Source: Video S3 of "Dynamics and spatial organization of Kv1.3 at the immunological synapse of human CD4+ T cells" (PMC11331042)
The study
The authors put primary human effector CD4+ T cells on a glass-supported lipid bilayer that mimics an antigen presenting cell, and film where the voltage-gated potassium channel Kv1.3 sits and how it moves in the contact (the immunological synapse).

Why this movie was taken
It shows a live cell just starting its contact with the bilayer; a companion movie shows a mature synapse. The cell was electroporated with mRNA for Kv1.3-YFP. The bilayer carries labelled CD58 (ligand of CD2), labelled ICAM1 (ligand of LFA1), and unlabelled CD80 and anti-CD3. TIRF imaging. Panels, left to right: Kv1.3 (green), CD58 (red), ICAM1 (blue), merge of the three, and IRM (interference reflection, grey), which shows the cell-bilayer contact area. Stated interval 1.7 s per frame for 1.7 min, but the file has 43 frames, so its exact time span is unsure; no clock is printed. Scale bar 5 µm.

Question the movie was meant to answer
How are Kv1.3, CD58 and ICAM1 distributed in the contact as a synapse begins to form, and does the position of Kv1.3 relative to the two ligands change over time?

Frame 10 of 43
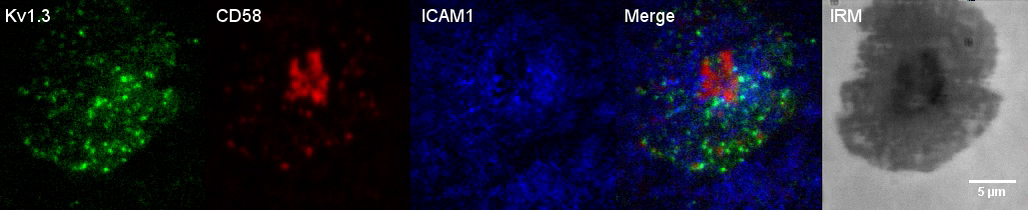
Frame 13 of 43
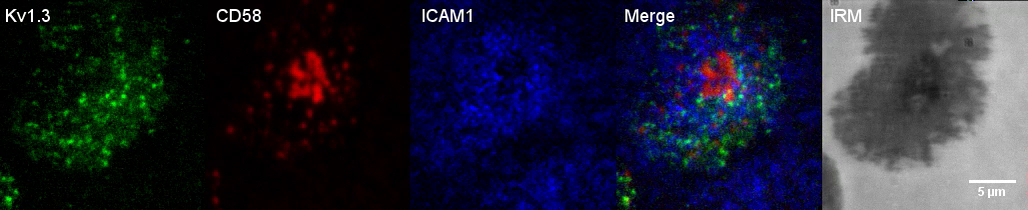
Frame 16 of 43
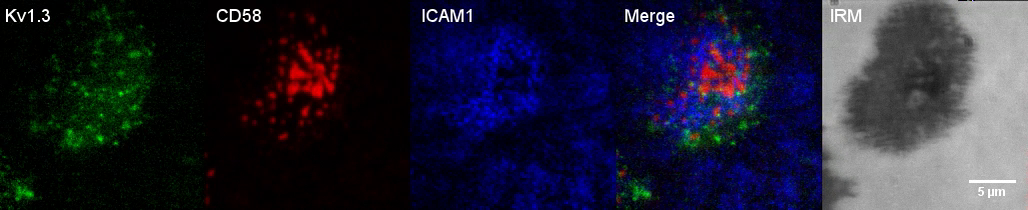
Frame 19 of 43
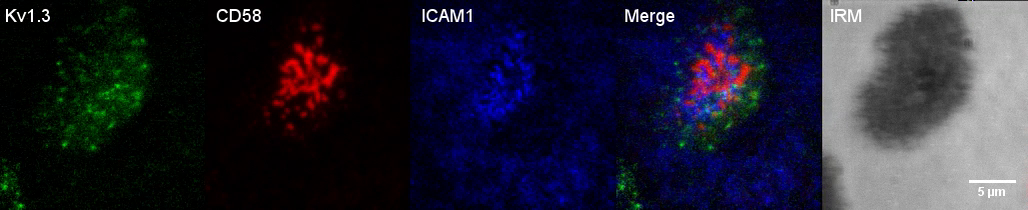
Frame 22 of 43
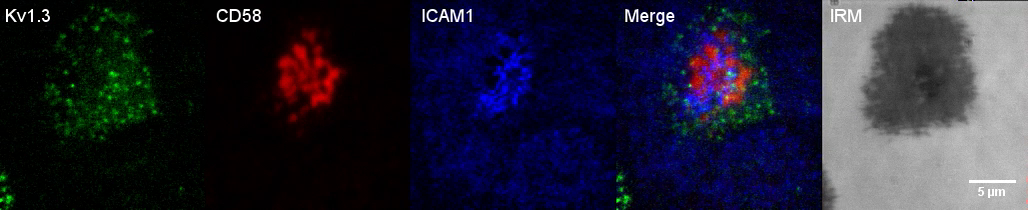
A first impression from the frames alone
One raised-membrane site seems to hold its place while the contact contracts around it. Seen: a pale IRM spot appears at the border of the CD58 mass by frame 10, enlarges to an irregular patch by frames 15 to 17, weakens or breaks into small spots in frames 19 to 23, and is again pale in frames 25 to 43. By eye its position shifts by only about 1 µm, while the margin retracts several µm and CD58 microclusters move inward. The notes treat the early and late pockets as separate; this one could be a single site with a history. Inference: a feature not carried by inward flow may be held from above (centrosome, nucleus, docked organelle) or from below (bilayer defect), and could be an early secretory cleft. Blurred IRM in frames 19 to 21 leaves continuity unproven.

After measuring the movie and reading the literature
Raised spots sit in adhesion-ring gaps
In one T cell, a small raised patch shifts only about 1 µm while the cell's footprint shrinks, but by the end it is one of several raised patches, nearly all lying where the CD2-CD58 adhesion is sparse, and the most obvious late patch is a new one.

Three things cannot be tested here: what lies above the site (no centrosome, granule or actin marker), what lies below it (no bare-bilayer image there afterwards), and repetition (one nascent cell). The proposed anchor or secretory cleft is therefore untested.

When a T cell lands on this bilayer it spreads, then contracts while CD58 rearranges from a central mass into a ring with gaps, the corolla. The first reader saw one pale IRM site, read as raised membrane, holding its place throughout.

The site is real. It is not distinguishable in frames 1-7, emerges by frames 8-10, peaks in frames 16-17, fades near frame 22 and is pale again later. It shifts about 1 µm while the margin below retracts about 5.5 µm. That it is one site throughout is probable, not proven: in frames 20-26 contrast is low and trackers disagree by up to 7 px. Two corrections: late frames hold four or five pale sites, and the most conspicuous emerges only from frames 31-33. The speck suggested for registration also appears in the mature-cell movie, so it is probably in the optics and cannot exclude stage drift.

Does stillness call for an anchor? The evidence is mixed. The site lies near the contraction centre, where uniform shrinkage predicts about 11 px of motion. But CD58 tracks at similar radius moved somewhat faster: only 3 of 9 or 5 of 11, by tracker setting, went inward as slowly, and 1 of 9 or 2 of 11 had as small a net speed. Point tracks are noisier than the pocket centroid, so a modest lag is seen, a hold is not shown.

What the later pale sites share is little CD58. Peaks fall below median CD58 in 25 of 25, 29 of 30 and 45 of 45 peak-frames in frames 19-27, 28-34 and 35-43, repeated views of a few sites in one cell; in frames 9-18 only 28 of 40 do, and the early pocket was not itself CD58-poor then. The one mature cell with IRM has a CD58-poor central pocket. I infer that membrane stands higher where short CD2-CD58 bonds are sparse, as expected of close contacts. Which causes which is untested.

A centrosome at about 20 s would be early; in killer T cells it takes about six minutes. A bilayer defect is unlikely given the onset and changing contrast.

Fig. 5B prints the patch and late spots, and no passage I read comments on them. What is left as new is one pocket's possible history as a future corolla gap, in one cell.

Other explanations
1. Held from above (centrosome, nucleus, docked organelle) or early secretory cleft: about 15%. For: the site is slower than most CD58 tracks at its radius. Against: CTL centrosomes arrive about 6 min after contact (PMC4448150), the pocket by about 20 s; 4-5 late pockets, not one; no marker, so untested.
2. Bilayer or coverslip defect: about 5%. For: small shift. Against: not distinguishable in frames 1-7; contrast rises, falls and rises; moves about 1 µm while bare-area IRM texture shifts no more than 0.2 px. That texture may be optical, and the speck is also in S4 (template correlation 0.93), so stage drift is not excluded.
3. Two pockets, one closing in frames 19-23 and another opening nearby: about 30%, about continuity only and compatible with the best reading. For: weak contrast, tracker disagreement. Against: centroid stays continuous.
4. IRM artefact (higher-order fringe, inner reflection): about 10% for the late sites, higher for the early one. PMC8587899 says IRM has inherent artefacts; late CD58 depletion argues for real gaps.

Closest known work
Nearest: PMC11969063 (opened at passages): CD2-CD58 contacts on bilayers are close contacts likely about 15 nm deep, excluding ICAM-1. Same: CD58 marks the close membrane. Differs: early 400 nm puncta, no IRM-pale gaps followed in time.
PMC8587899 (opened at passages): IRM of T cells on bilayers often shows close patches beside elevated areas. Differs: fixed murine cells, no CD58.
PMC4448150 (opened at passages): actin clears within a minute, centrosome at about 6 min, secretory cleft beside the cSMAC. Differs: CTLs, no IRM.
Not opened: PMC4361759 (search hit); the corolla paper, source ref. 2, was not found.
Left as new: only the frame-by-frame history of one early pocket beside the CD58 mass that may end as a corolla gap, in 1 cell.

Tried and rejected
My first claim that neighbouring CD58 moves as little as the pocket: withdrawn; it rested on one of three nearby tracks, and the same-radius comparison goes partly against it.
Speck as bilayer landmark: rejected, same mark in S4. Texture match between movies: r = 0.19, inconclusive.
Kv1.3 at the pocket: percentile 0.32-0.92, no stable trend. ICAM1: 60th-92nd percentile from frame 19, but IRM-ICAM1 correlation only 0.08-0.40, so wider integrin spacing is not shown.
Tracking other sites back before about frame 19 was unreliable.

